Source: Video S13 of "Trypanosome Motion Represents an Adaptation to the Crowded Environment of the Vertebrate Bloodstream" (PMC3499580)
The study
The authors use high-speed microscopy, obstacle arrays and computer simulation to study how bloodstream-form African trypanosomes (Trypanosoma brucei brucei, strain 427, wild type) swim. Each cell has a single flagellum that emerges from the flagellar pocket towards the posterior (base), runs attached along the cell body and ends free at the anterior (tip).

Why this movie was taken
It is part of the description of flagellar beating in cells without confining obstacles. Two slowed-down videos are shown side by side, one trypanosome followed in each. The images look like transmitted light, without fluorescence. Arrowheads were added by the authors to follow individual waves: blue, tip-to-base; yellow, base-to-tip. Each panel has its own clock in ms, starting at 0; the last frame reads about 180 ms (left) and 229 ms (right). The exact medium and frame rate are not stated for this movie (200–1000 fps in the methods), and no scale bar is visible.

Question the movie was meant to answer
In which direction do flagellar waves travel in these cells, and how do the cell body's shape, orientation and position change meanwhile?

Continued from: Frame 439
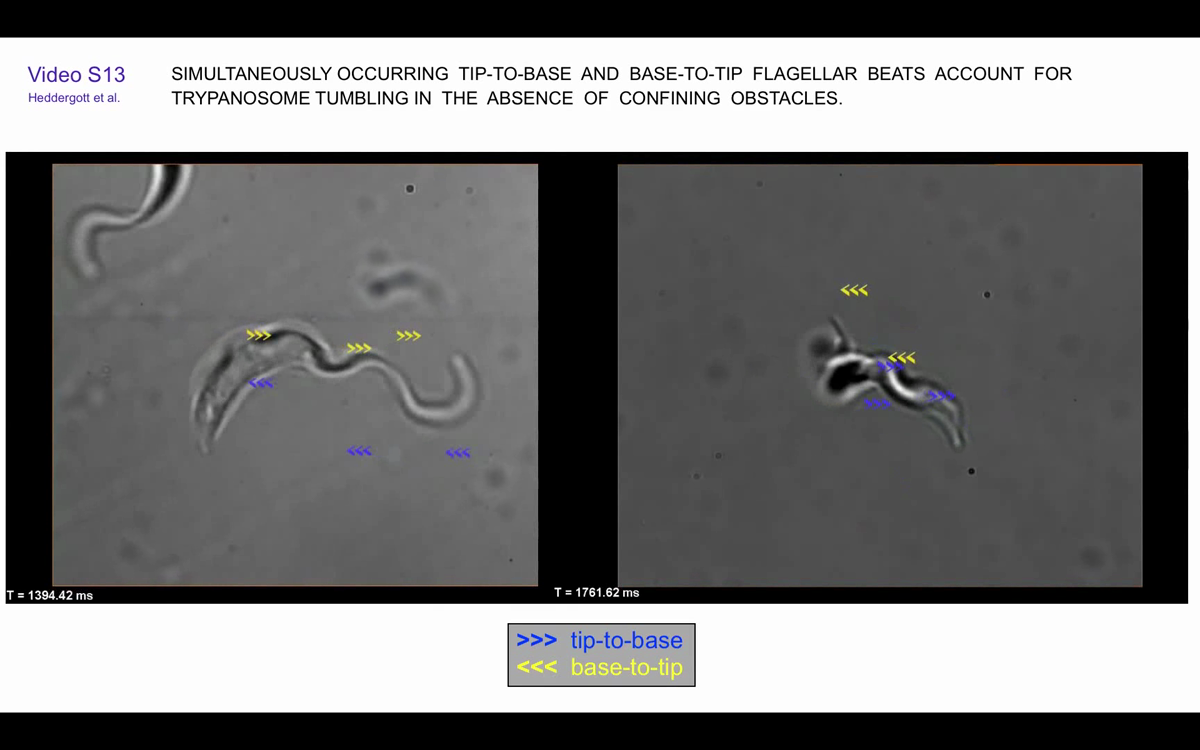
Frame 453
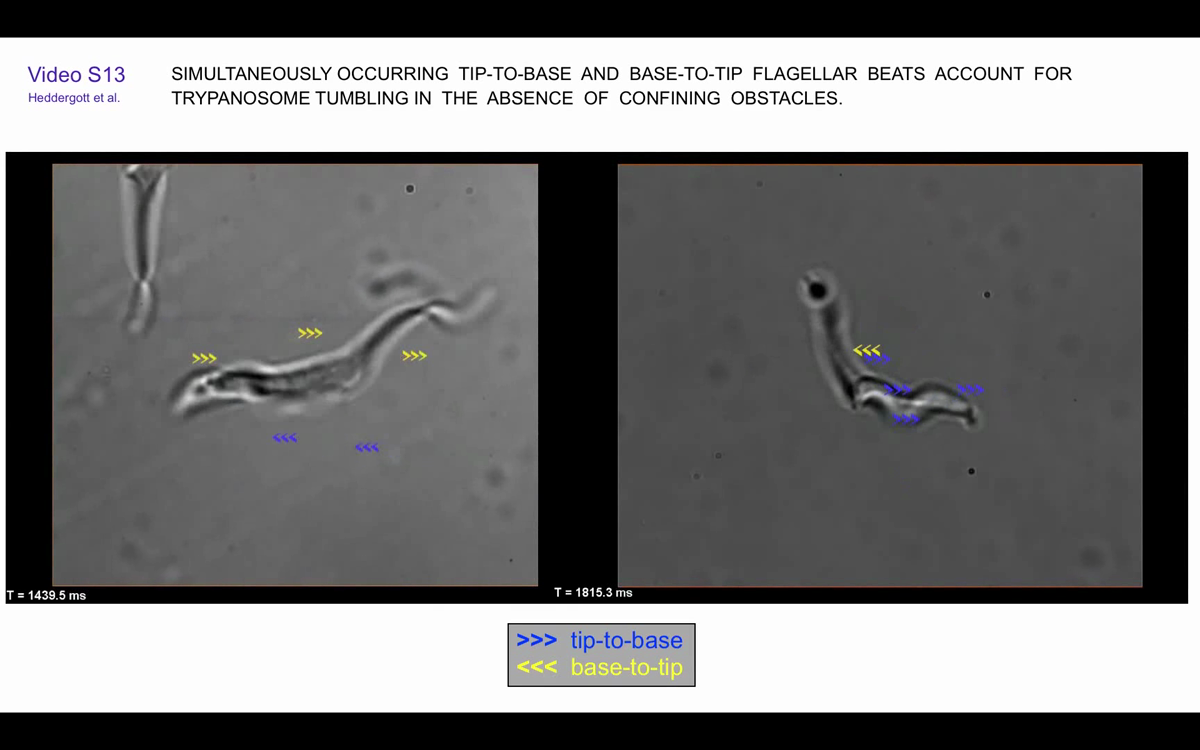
The left trypanosome sends another tip-to-base bend from its anterior into the thick body, and both ends straighten. The hook tightens by 1401 ms, reaches the body junction by 1414 ms, then leaves the slender anterior sweeping outward in a long arc. The preceding tip-to-base bend is marked at the posterior at 1430 ms; about 10 ms later a base-to-tip bend is marked there. This repeats the sequence seen near 1324 ms, but still does not show that arrival triggers initiation. The posterior swings up almost into line, and the dark flagellar band shifts across the body, so the cell probably rolls. It extends at both ends rather than travelling. No new hook has formed by 1440 ms, so the roughly 45 ms rhythm is not strict.

In the right cell, the compact anterior unfolds by 1781 ms into a raised arm ending in a round, ringed spot, supporting folding through depth. Opposing markers overlap on it near 1801 ms, while the posterior lifts modestly.

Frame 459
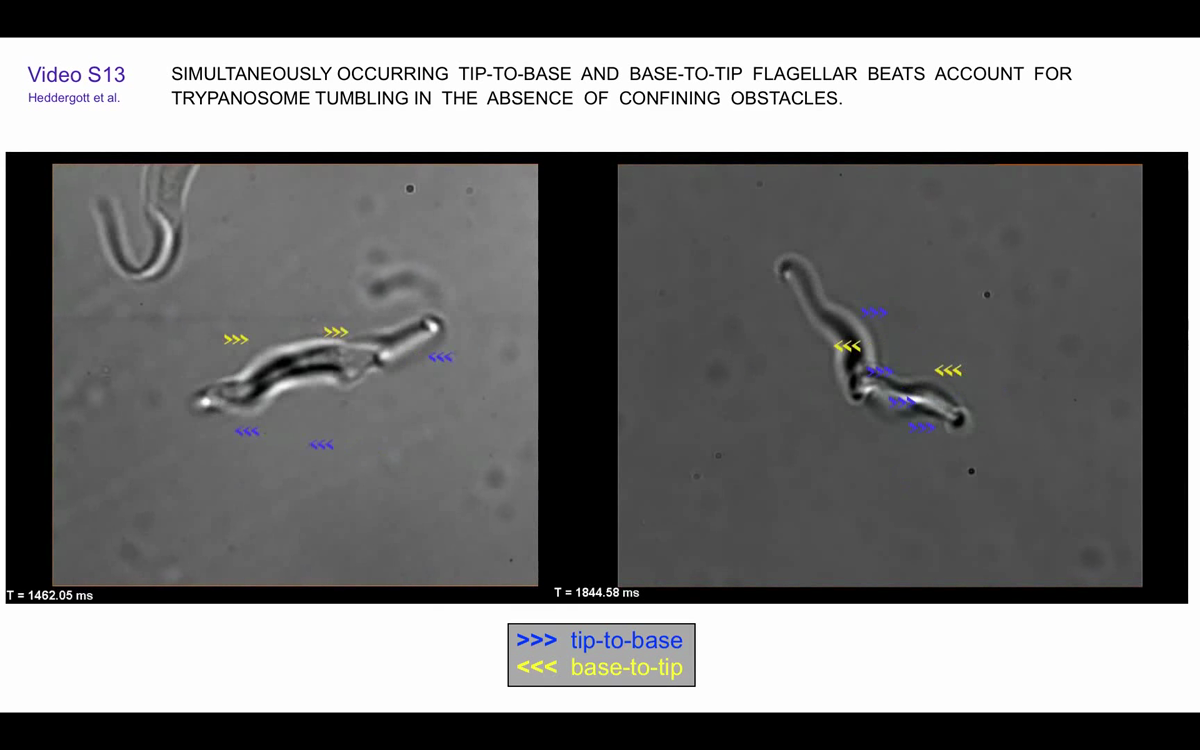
The left trypanosome starts another distal beat while earlier bends still cross its body. A tip-to-base bend is marked on the anterior at 1449 ms, about 61 ms after the last marked start. Meeting the outgoing base-to-tip marker by 1456 ms, it alone remains marked there at 1462 ms. The slender anterior collapses into a short double bar with bright ends, probably a hairpin seen edge-on. The thick body arches as both ends draw in, so this is shortening without clear travel. Here tip-to-base bends outpace base-to-tip ones only modestly, and the marked bends keep much the same pace in the thin anterior and the thick body, so stiffness alone does not explain the larger contrast seen earlier.

The neighbouring trypanosome, unmarked, curls its tip by 1449 ms and widens the curl into a U whose bend lies farther from the tip, independently suggesting tip-to-base propagation.

In the right cell, the foreshortened anterior unrolls into a long, in-focus arm. A tip-to-base marker at the posterior disappears by 1825 ms; a base-to-tip marker appears there by 1835 ms, resembling the left cell's sequence, though still not showing cause.

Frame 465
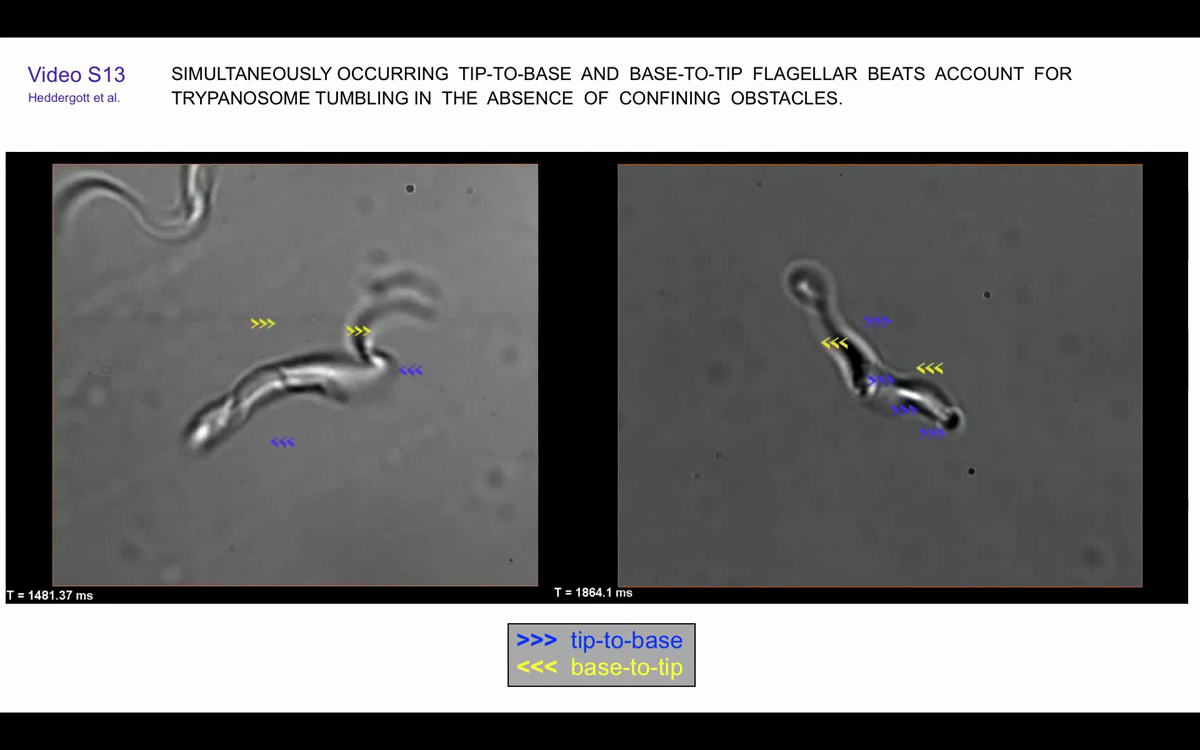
The left trypanosome carries its tip-to-base bend to the junction with the thick body, and the fold's opening confirms the hairpin suspected earlier. The bright fold retreats baseward along the anterior. Between about 1475 and 1481 ms, the slender distal flagellum springs out from beside the body into a raised, blurred arc, probably partly out of plane. Base-to-tip bends keep advancing meanwhile, so the two programs still overlap. The preceding tip-to-base marker is gone from the posterior by 1475 ms, and that end tips downward as it did near 1324 ms. No new base-to-tip bend is marked there yet. The body's dark bands rearrange, suggesting roll, while its middle hardly travels.

The neighbouring trypanosome's U-bend moves farther from its tip and an opposite bend follows distally, making an S; this strengthens the case for tip-to-base propagation.

In the right cell, the anterior tip turns into a ringed spot by 1859 ms, probably pointing through depth. Opposing markers advance slightly while the body stays in place.

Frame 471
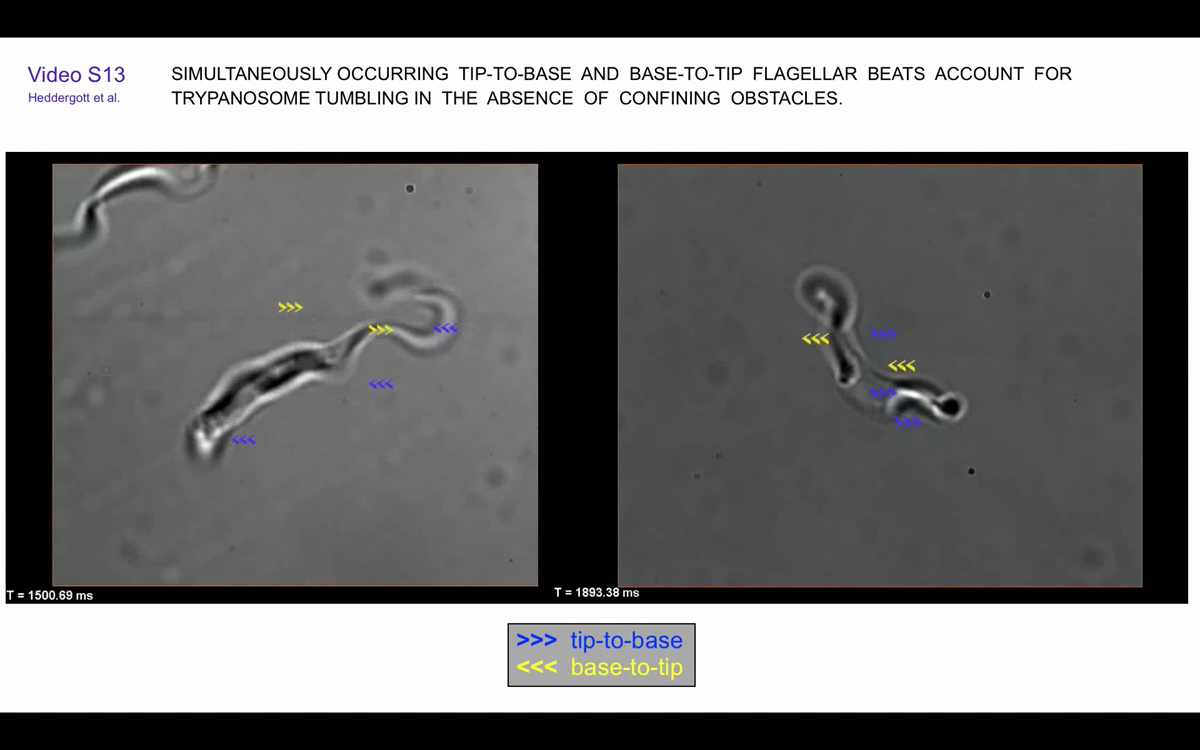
The left trypanosome fires another distal beat before the previous tip-to-base bend has cleared its body. Once the fold at the body junction relaxes, the slender anterior straightens outward by about 1488 ms. A new tip-to-base bend is marked at its end at 1491 ms, and by 1501 ms this has grown into a wide U. That is about 42 ms after the 1449 ms start and makes up for the long gap before it, so the beat keeps an average near 50 ms while single intervals vary. Three tip-to-base bends now share the flagellum with two advancing base-to-tip bends. The foremost nears the posterior, which dips slightly, with no new base-to-tip bend marked there yet. Dark bands merge along the body's axis, probably through roll, and there is little net travel. The stationary blurred patch above the anterior is probably a separate object, not part of the raised arc I described earlier.

The neighbour's bends shift away from its tip and a new kink follows distally, again fitting tip-to-base propagation.

In the right cell, the anterior spot opens into a curl while mid-body contrast fades, suggesting bending through depth. Its most posterior tip-to-base marker disappears, but the cell stays in place.

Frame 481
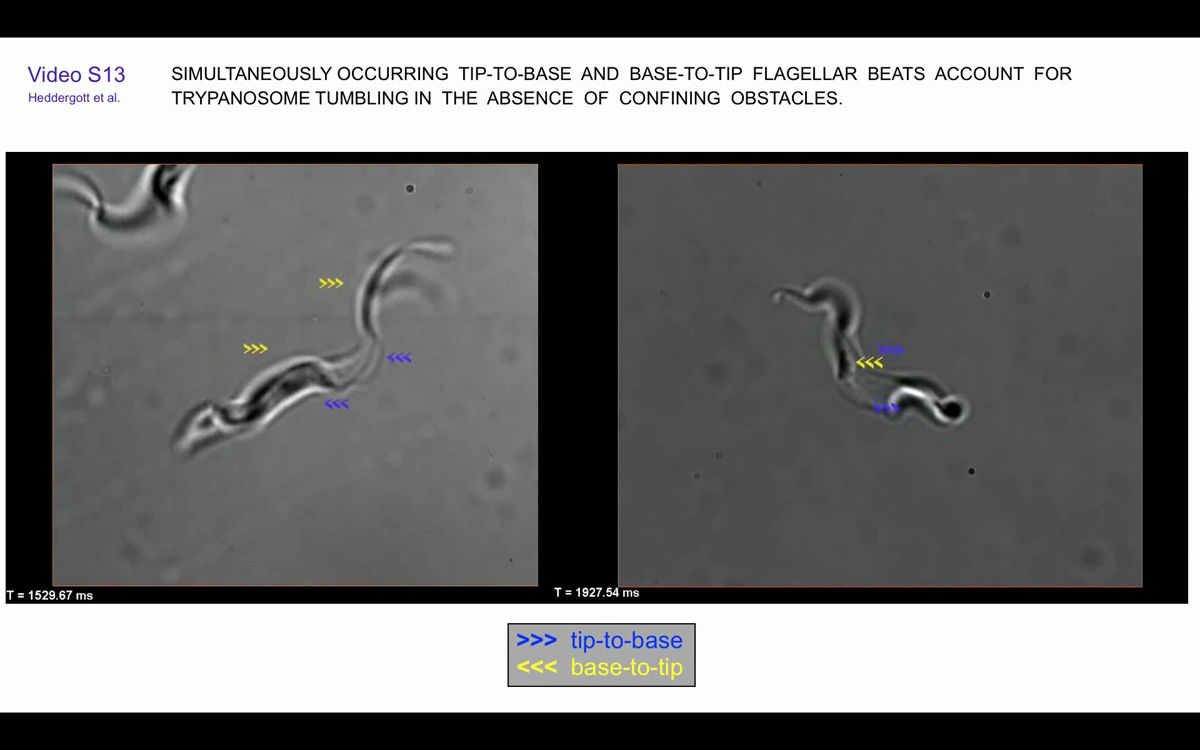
The left trypanosome's latest distal beat moves baseward as its basal program restarts. The U-bend leaves the free end and travels toward the body junction, so by 1520 ms the slender flagellum beyond it has swung up, and by 1530 ms the tip flicks outward. The posterior tip-to-base marker disappears by 1504 ms, just as a new base-to-tip bend is marked on the rear body. This repeats the earlier sequence, still without showing cause. Opposing bends now advance at similar projected speeds, so the earlier contrast is not a fixed property of the two directions. The dipped posterior extends and shows its tapered end, probably through roll, while the mid-body hardly travels. The sweeping flagellum leaves the blurred patch behind, supporting a separate object.

In the right cell, the anterior curl unrolls into a thin, in-focus tip as a base-to-tip marker there disappears. Other opposing markers converge near the fold while the posterior end stays put, so this is reshaping with little travel.

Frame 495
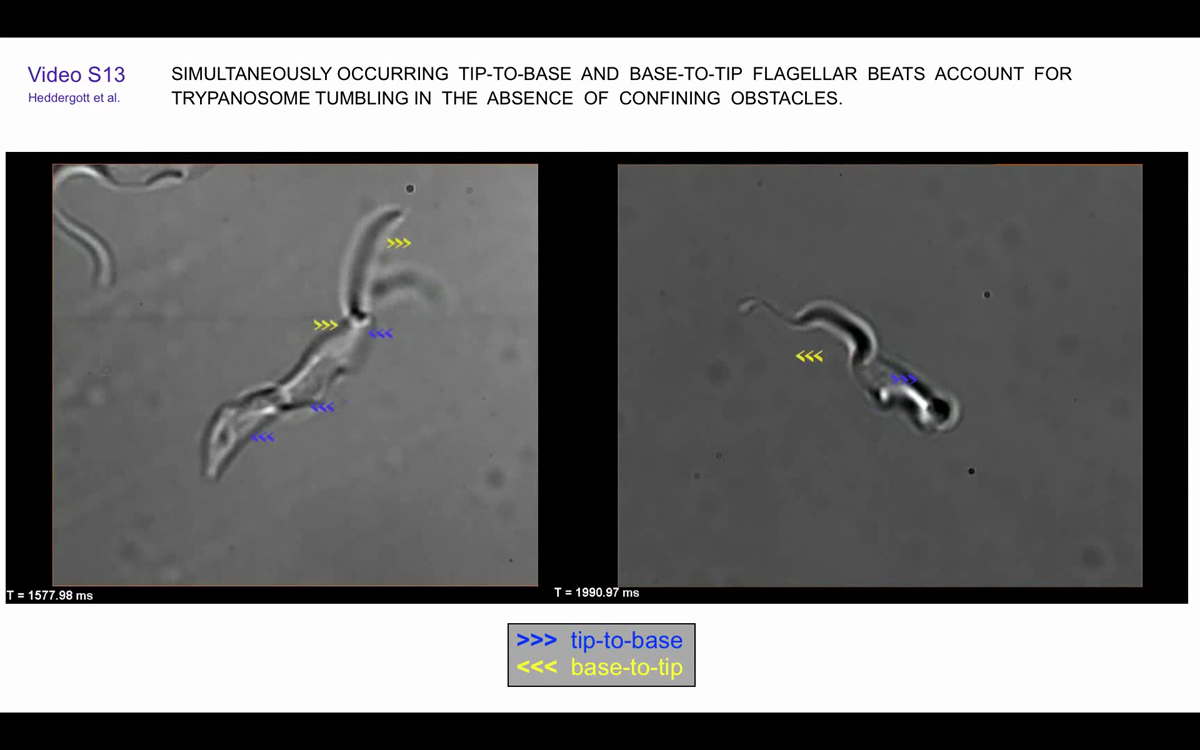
The left trypanosome launches another distal beat, and the resulting folding accompanies a turn rather than forward swimming. Its anterior first extends, with the tip turned up by about 1540 ms. A new tip-to-base bend is marked there at 1546 ms, roughly 55 ms after the last marked start and so within the usual spread. The fold reaches the body junction within about 30 ms, and the flagellum beyond it whips upright. On the way it passes one base-to-tip bend and meets a second at the kink. As the foremost tip-to-base bend nears the posterior, that end swings down and the body axis steepens by perhaps 20°, with only a small anterior-ward shift.

In the right cell, the anterior curls into a tight hook by 1962 ms and unfurls into a thin extended flagellum by 1991 ms. The hook is unmarked, but it begins as a small curl at the tip and deepens farther back, which suggests a distal, tip-to-base beat. The opposing markers near the fold have separated, one into the body and one along the anterior, supporting passage rather than cancellation. The posterior stays nearly fixed.

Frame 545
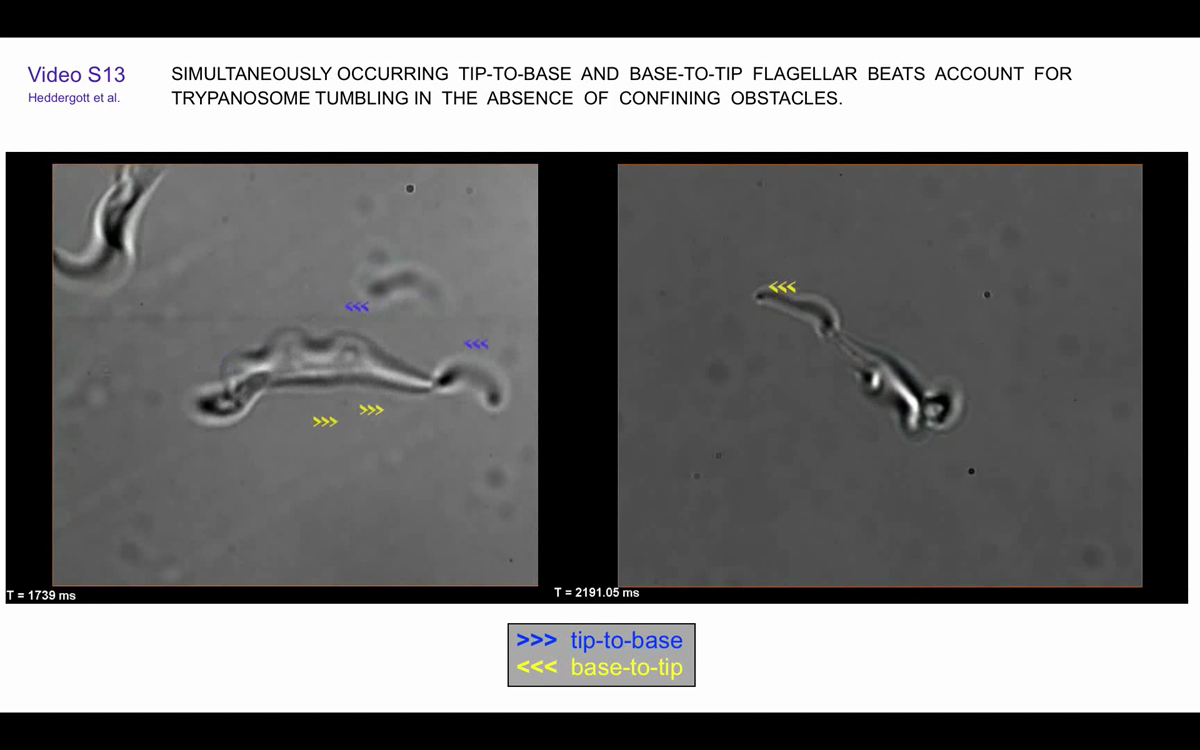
The left trypanosome turns almost about its mid-body while its distal flagellum keeps beating. A tip-to-base bend starts as a hook at the free end by 1600 ms. The slender anterior then forms similar arches at 1658 and 1710 ms, each marked tip-to-base, with an extended shape between, and a further bend is marked at the tip at 1739 ms. This spacing of about 50 ms fits the earlier rhythm. Base-to-tip bends are marked on the body throughout. As the anterior lashes, the body axis falls by roughly 40°, more than undoing the last steepening: the posterior rises while the body junction drops. The middle shifts only slightly anterior-ward. The compact dark posterior at 1739 ms probably tilts through depth.

In the right cell, one base-to-tip bend is marked from the body beside an opposing marker at 2059 ms to the free tip by 2191 ms, again supporting passage. Unmarked hooks form at the free tip at about 2010 and 2074 ms, so distal beats probably continue without arrowheads. The anterior folds into a hairpin at 2123 ms and re-extends as that fold runs off the tip. After the last tip-to-base marker disappears, soon after 2123 ms, the cell does not back up; unmarked distal beats, brief posterior adhesion or out-of-plane thrust could each explain this.

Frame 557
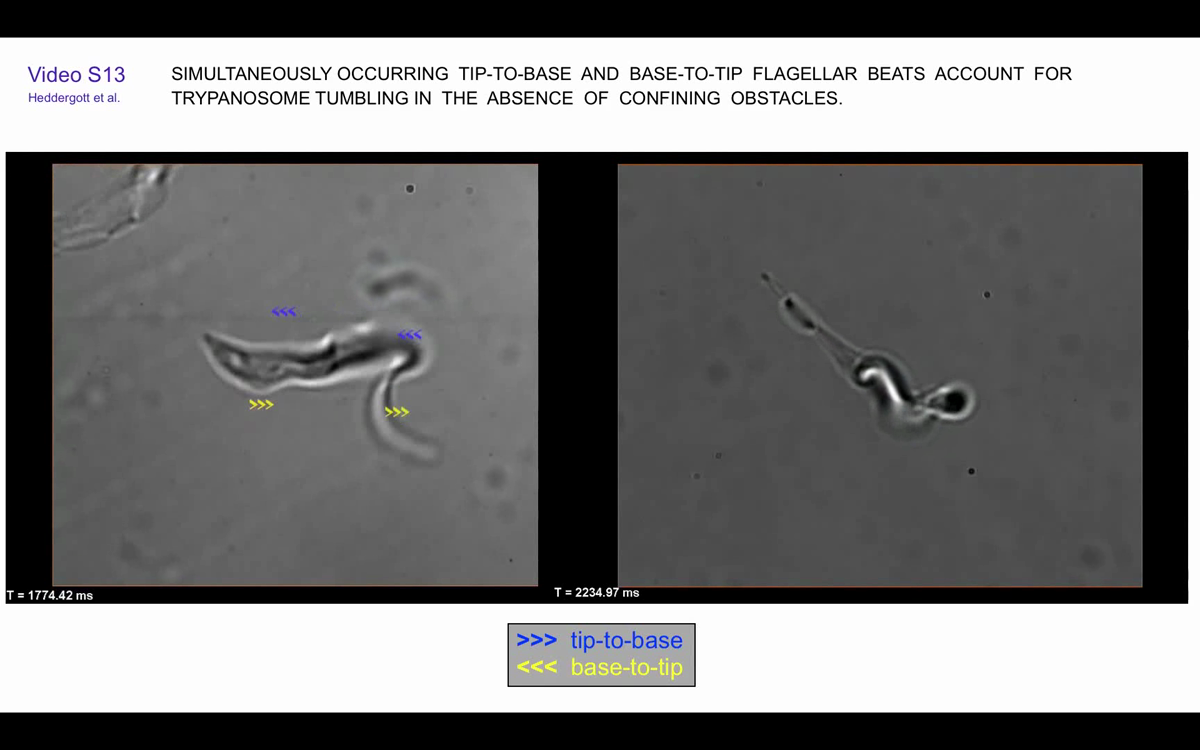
The left trypanosome drives its latest distal bend into the body junction while its basal program starts again. The free anterior shortens until about 1762 ms, then by 1771 ms swings out below the junction as a long arc, blurred and so probably partly out of plane. The posterior, compact and dark before, lifts into a sharp taper, and the body broadens, suggesting pitch and roll; the mid-body hardly travels. A new base-to-tip bend is marked at the posterior by 1755 ms while the leading marked tip-to-base bend is still in mid-body. The previous one left the posterior only about 23 ms earlier, so this lag, longer than the 6-20 ms of most earlier cases, loosens any link between arrival and basal start without ruling it out. No new distal bend is marked by 1774 ms, but only 35 ms have passed since the last start, so the rhythm is unchanged.

In the right cell, the last base-to-tip marker disappears from the tip by 2201 ms and the anterior straightens, as expected when a bend runs off the end. The body then arches, unmarked and of uncertain direction, and its posterior shifts only slightly outward.

